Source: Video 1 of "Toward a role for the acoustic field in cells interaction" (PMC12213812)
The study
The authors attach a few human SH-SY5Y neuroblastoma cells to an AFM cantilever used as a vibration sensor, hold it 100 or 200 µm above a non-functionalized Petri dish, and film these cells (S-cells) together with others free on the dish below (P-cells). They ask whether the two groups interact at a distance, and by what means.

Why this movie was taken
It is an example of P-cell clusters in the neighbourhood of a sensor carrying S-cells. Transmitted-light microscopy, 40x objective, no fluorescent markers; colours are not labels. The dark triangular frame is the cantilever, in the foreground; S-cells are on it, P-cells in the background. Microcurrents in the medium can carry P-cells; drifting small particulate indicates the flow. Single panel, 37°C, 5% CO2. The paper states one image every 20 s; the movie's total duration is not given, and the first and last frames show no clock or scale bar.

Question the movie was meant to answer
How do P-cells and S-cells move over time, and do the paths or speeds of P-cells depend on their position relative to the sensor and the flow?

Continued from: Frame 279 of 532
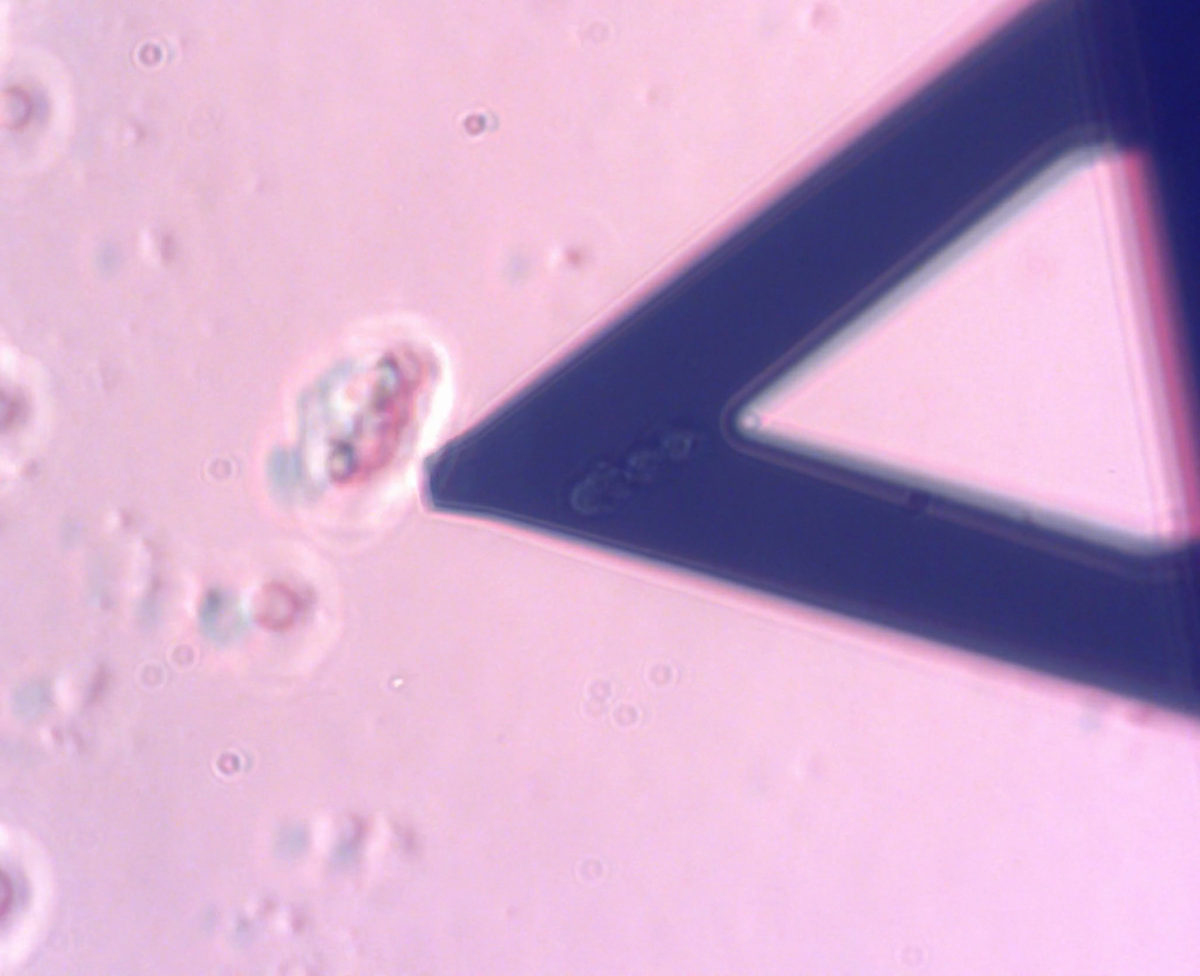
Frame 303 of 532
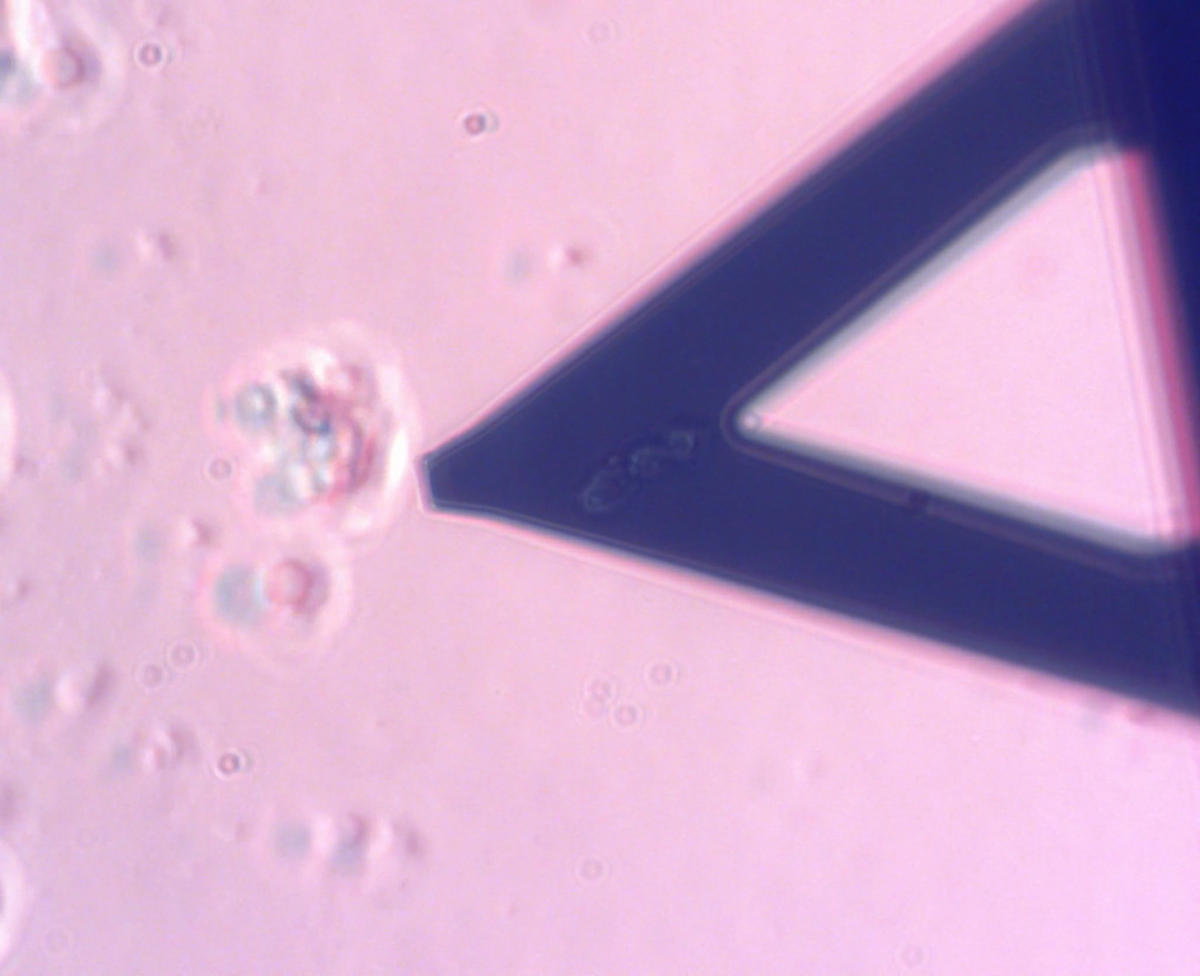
The P-cell aggregate makes only a passing overlap with the sensor before swinging away, so closeness to the tip again fails to become capture. Its upper cells lean past the edge of the tip by frame 283. By 287, about 80 s later at the stated interval, the aggregate is upright and clear, fast enough to suggest rolling or tipping in uneven flow. It then backs off more slowly and widens until frame 295, as a rounded cell emerges on the side away from the sensor. Loose contacts, probably cadherin-based, would let cells shift like this without separating; rotation into view is likelier than division. By frame 303 the aggregate has edged slightly back and toward the lower-arm cell.

The lower-arm cell only jitters, probably lightly stuck, and a small body settles between it and the aggregate. Small bodies farther out drift toward the upper-arm side while others stay fixed. One far-edge P-cell group moves further into view as another withdraws, again favouring uneven flow.

The S-cells keep their order, but by about frame 302 the two farther from the tip flatten against each other into a joined pair, probably as their contact widens. The end body keeps a small knob on its rim.

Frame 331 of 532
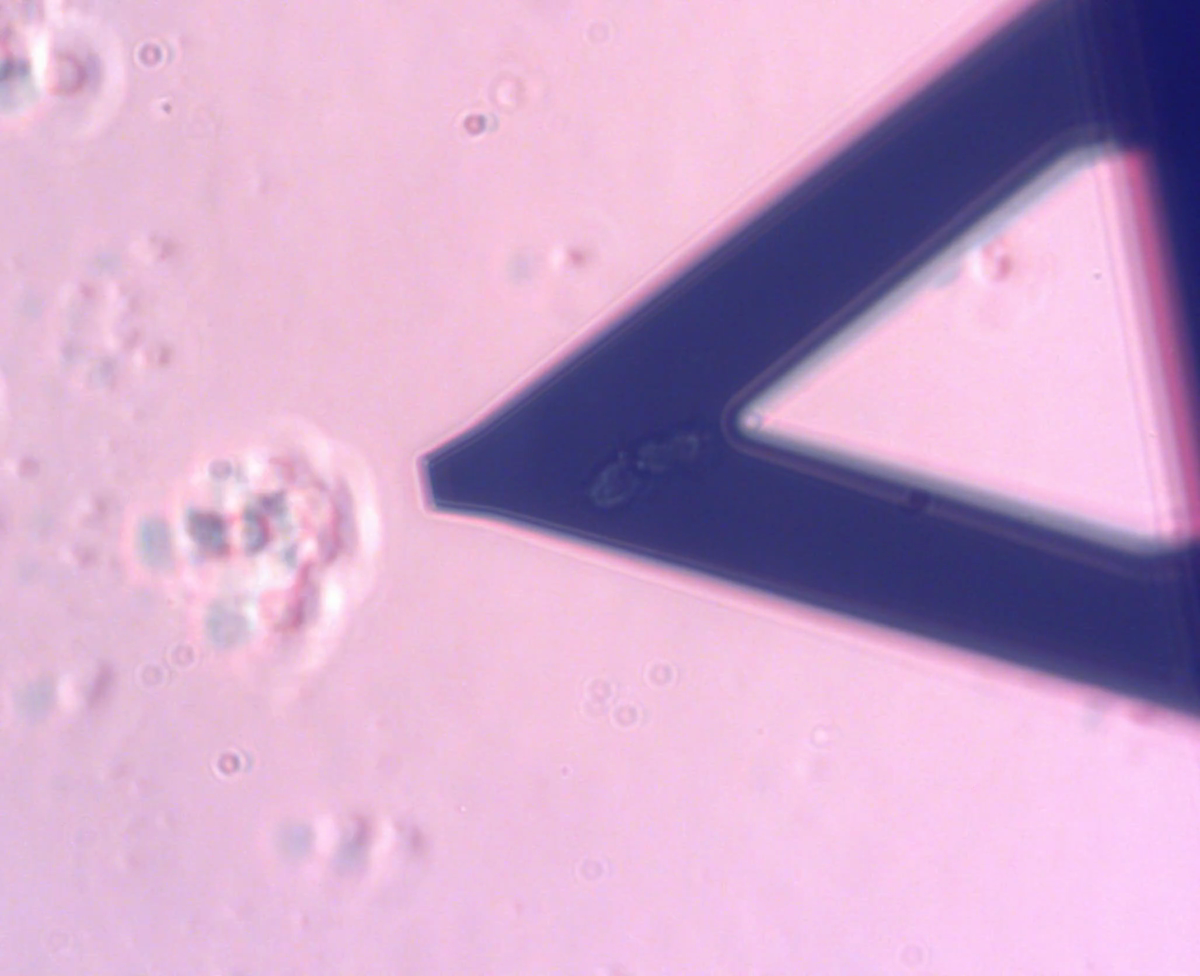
The aggregate joins the lower-arm P-cell, making one compact clump, again after only a passing overlap with the sensor. Up to frame 308 its cells spread and lean onto the tip edge, and by 312 they stand as a narrower column just above the lower-arm cell. By 317, about 100 s later at the stated interval, the mass has swung off the tip and down onto that cell, which stays nearly in place, probably as the clump's lower lobe. The clump then only shifts slightly until 331, so contact appears stable, perhaps through new cadherin adhesion.

Small bodies on the far side drift toward the upper arm, opposite to the aggregate's move, so one uniform current cannot explain the merger. Toppling of a loosely anchored aggregate, or a different flow at its depth, could; P-cell attraction remains possible. Inside the cantilever window, a rounded body drifts tipward, then slows.

The end S-cell body turns more steeply on the cantilever and carries a short thin spike by 329-331, while the other two stay joined. The spike could be a retraction fibre or a small protrusion.

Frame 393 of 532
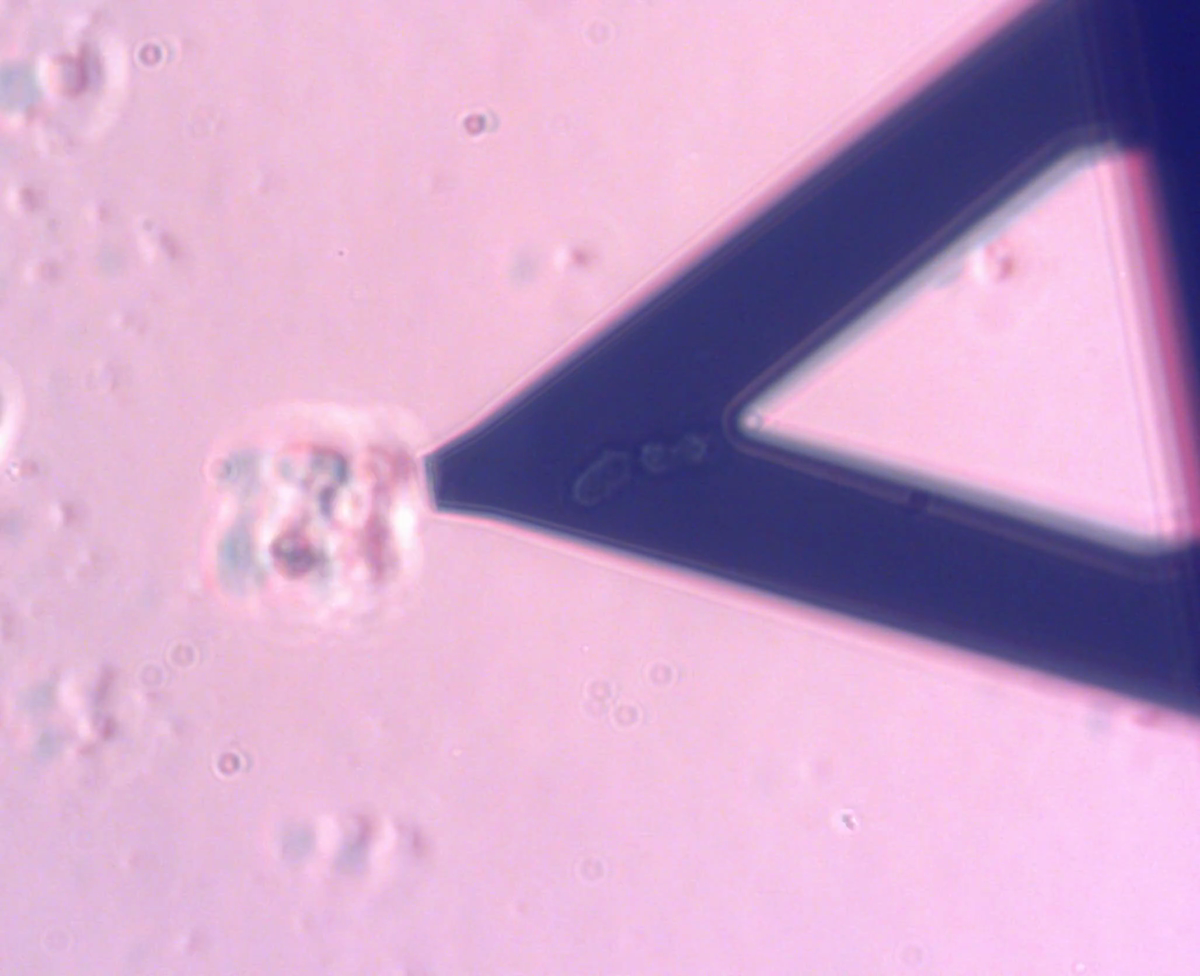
The merged P-cell clump survives its first long move intact, so the joining of the aggregate and lower-arm cell was more than overlap. It barely shifts until frame 341, rounds up by 352, then tilts and slides down and toward the sensor by 362. It swings back by 372, comes to overlap the tip edge in projection by 383, and stands more upright there at 393. Cell positions change as a darker body appears inside, as expected if a stacked clump rolls while contacts, probably cadherin-based, hold.

The net approach leaves attraction possible, but the reversal shows no steady pull. Small bodies on the far side mainly drift toward the upper arm, while others and the body in the cantilever window stay put. Thus the clump's sideways path is not explained by that drift alone; uneven flow near the dish or loose anchorage could contribute.

The end S-cell body changes shape most. Its spiked form draws out to a point by 341, shows two lobes around 368-374, then smooths into an oval and draws apart, leaving a narrow gap by 393. The two lobes suggest it still holds both end cells. The other two S-cells stay joined, so only this contact loosens.

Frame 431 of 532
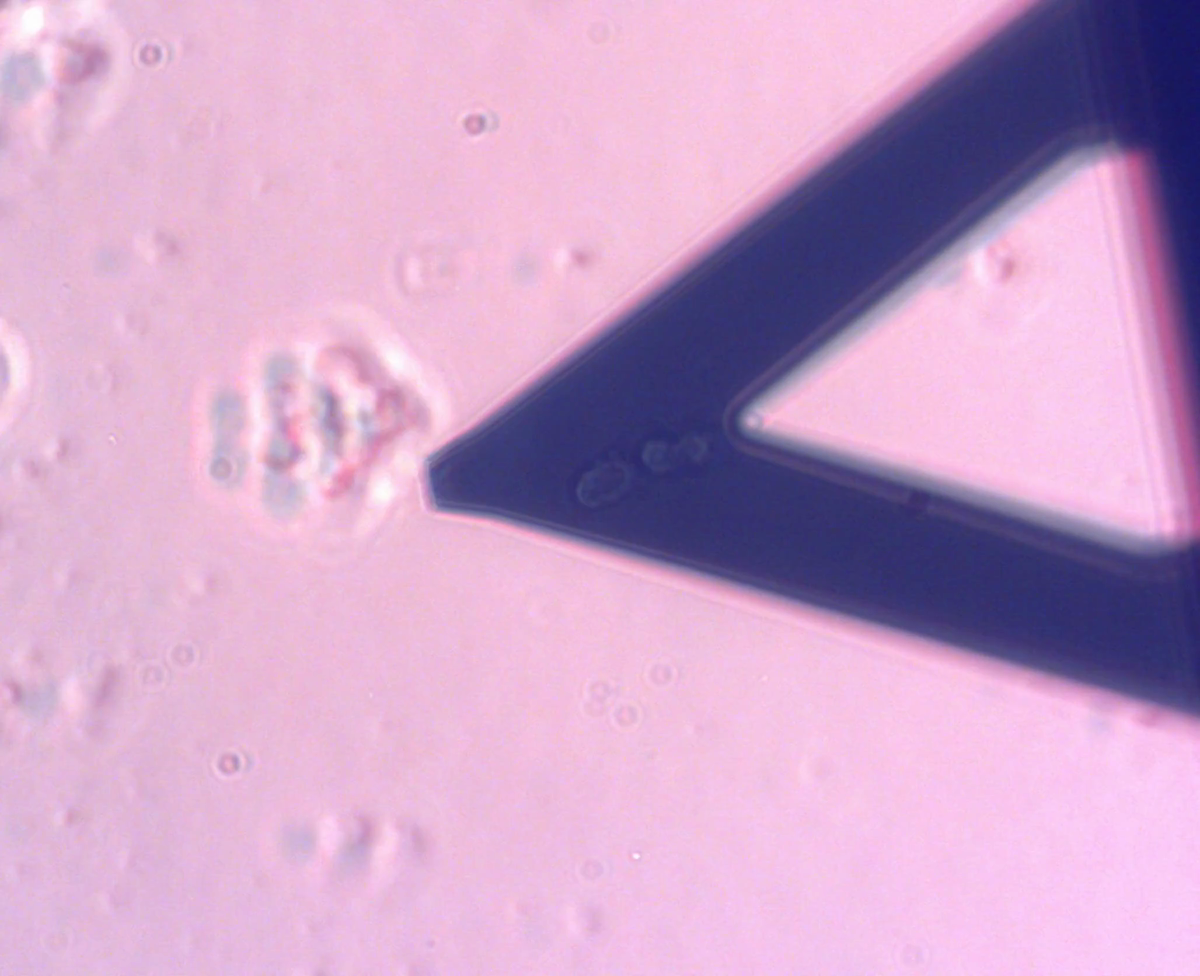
The merged P-cell clump lingers beside the sensor tip, then slides off toward the upper-arm side, so its latest closeness again fails to become capture. It rises slightly by frame 399, edges onto the tip in projection around frames 406 to 412, and mostly tilts in place until 418. By 431 it has climbed faster and drawn slightly back, its tip-facing cells turning from an upright column into a wedge. This partial turn without separation fits rolling held by cell contacts, probably through cadherins.

The far-edge P-cells and small bodies also creep toward the upper-arm side. A rounded body emerges from behind the upper arm by 425 and travels quickly away from the cantilever base by 431, while other bodies and the one in the window stay fixed. Uneven microcurrent therefore explains the clump's path more readily here than in the last interval, though weak dish adhesion could have caused the delay.

The end S-cell body stays a smooth oval, slightly apart from the joined pair, with no obvious response to the departing clump.

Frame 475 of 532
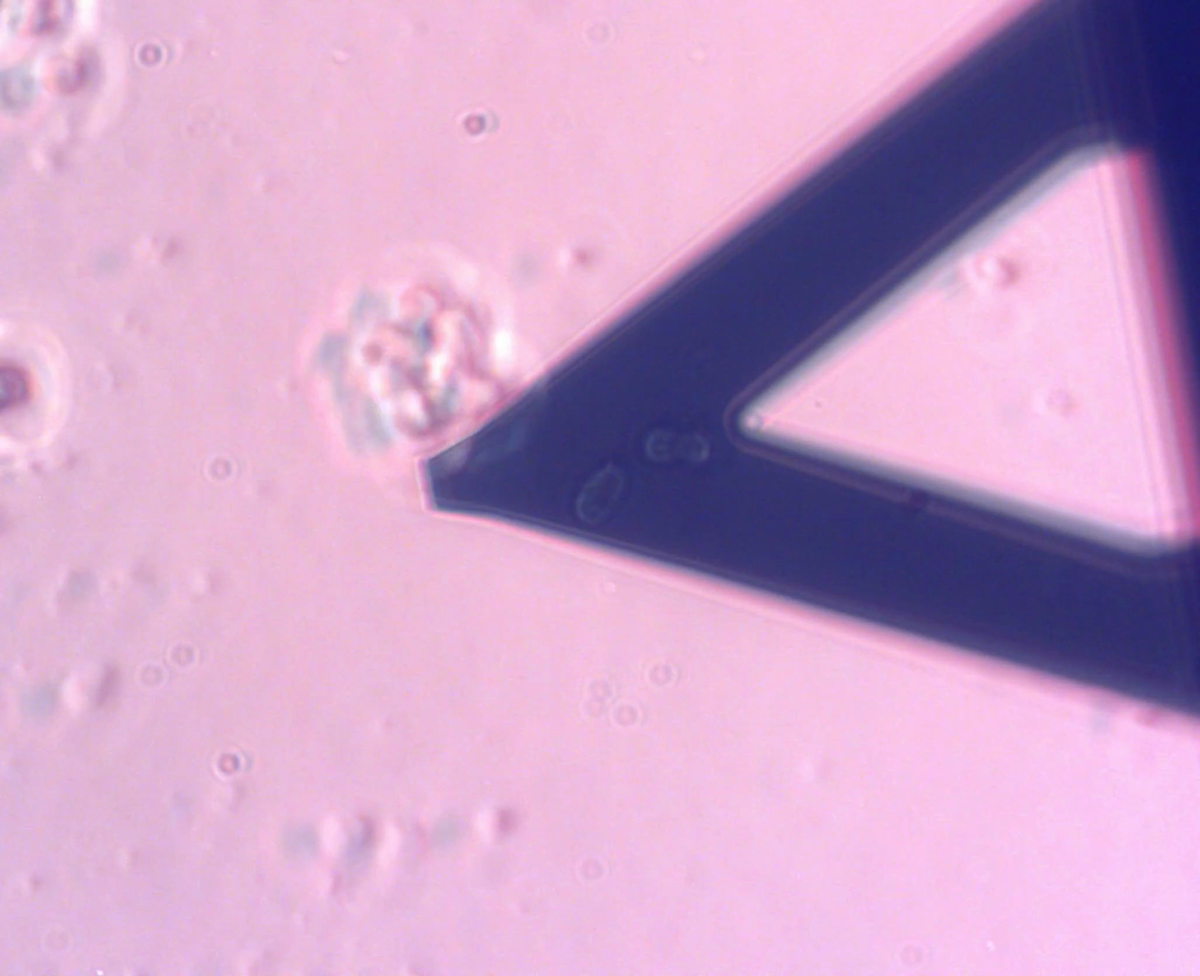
The merged P-cell clump turns back toward the sensor, so my "slides off" was premature. It shifts in steps: slightly by frame 438, then toward the upper arm by 453, a near-halt until 468, and another step that leaves its near cells overlapping the arm just behind the tip. This is overlap in projection, not contact. Its cells change places without separating, as expected of a rolling clump held by contacts, probably cadherin-based.

At frame 469 the clump and a far-edge P-cell are smeared, while the sensor, S-cells and stuck bodies stay sharp. Both free groups therefore move within one exposure, and the last step follows within about two minutes. A brief jolt or flow pulse is the likeliest cause, and it shows how loosely these P-cells sit.

A small body on the lower-arm side drifts steadily away from the cantilever base, opposite to the clump, so simple uniform drift cannot explain the whole approach, and attraction stays open. The far-edge group first moves inward too, then turns into a single rounded outline and slips back.

The end S-cell body turns more upright, carries a short pointed process and parts further from the joined pair. Its timing near the approach does not establish a response.

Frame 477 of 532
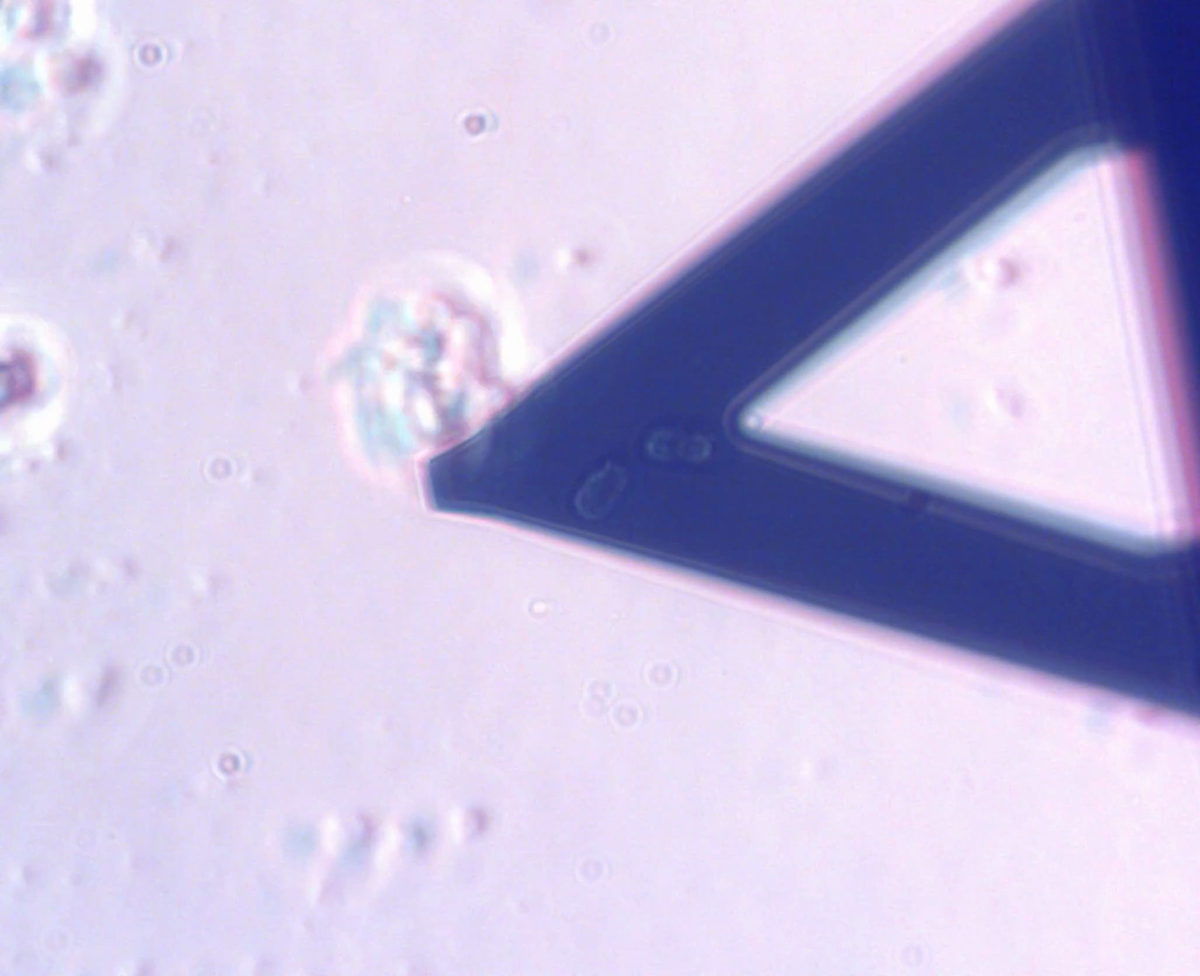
The merged P-cell clump edges a little further toward the cantilever arm, continuing its last step rather than settling. Over about 40 s at the stated interval, its outer side draws inward and its lower cells shift toward the arm, mostly after frame 476, so its projected outline narrows. A small turn or tilt, with cell contacts still holding, explains this better than contraction in so short a time. The overall brightness also changes then, so the exact outline and apparent cell detail are less certain.

Inside the cantilever window, one small body moves steadily away from the base while its neighbour stays fixed. A small body on the lower-arm side drifts the same way, opposite to the clump. Flow is therefore still present, but particle drift at those positions does not account for the clump's approach. A different current near the dish, loose anchorage or attraction remains possible. The S-cells keep their arrangement, so no response to the closer P-cells is visible.

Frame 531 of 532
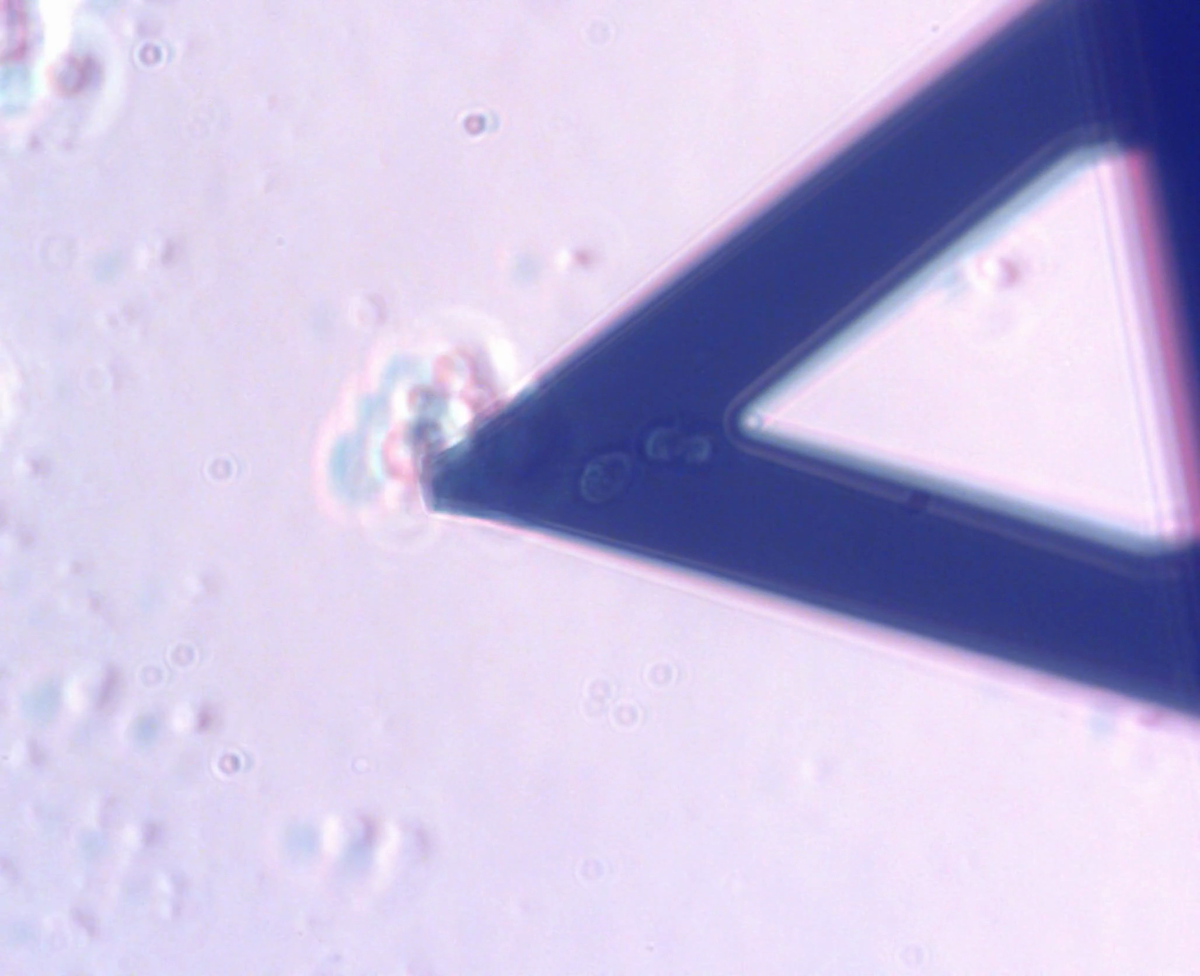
The merged P-cell clump now stays at the sensor tip rather than sweeping past, in one of its longest overlaps so far. Between frames 478 and 481, about a minute at the stated interval, it dips toward the cantilever base and partly across the arm in projection, then rests there until 486. It swings back by 495, slides slowly around the tip and, from about 513, mostly tilts in place. Its cells shift without separating, again as if rolling while contacts (probably cadherin-based) hold.

On the lower-arm side, one small body leaves a fixed neighbour and drifts steadily away from the cantilever base; a faster speck goes the same way early. A far-edge P-cell also mostly withdraws by 495 to 504. The clump does not follow that outward drift, so something may retain it: weak dish adhesion, sheltered flow near the dish or attraction. This movie cannot separate these, and overlap still does not show contact.

The end S-cell body loses its pointed process by about 490 and rounds up, still apart from the joined pair, so it is held by the cantilever and not by its neighbours. Such changes occurred earlier too, so they are not clear evidence of a response to the P-cells.

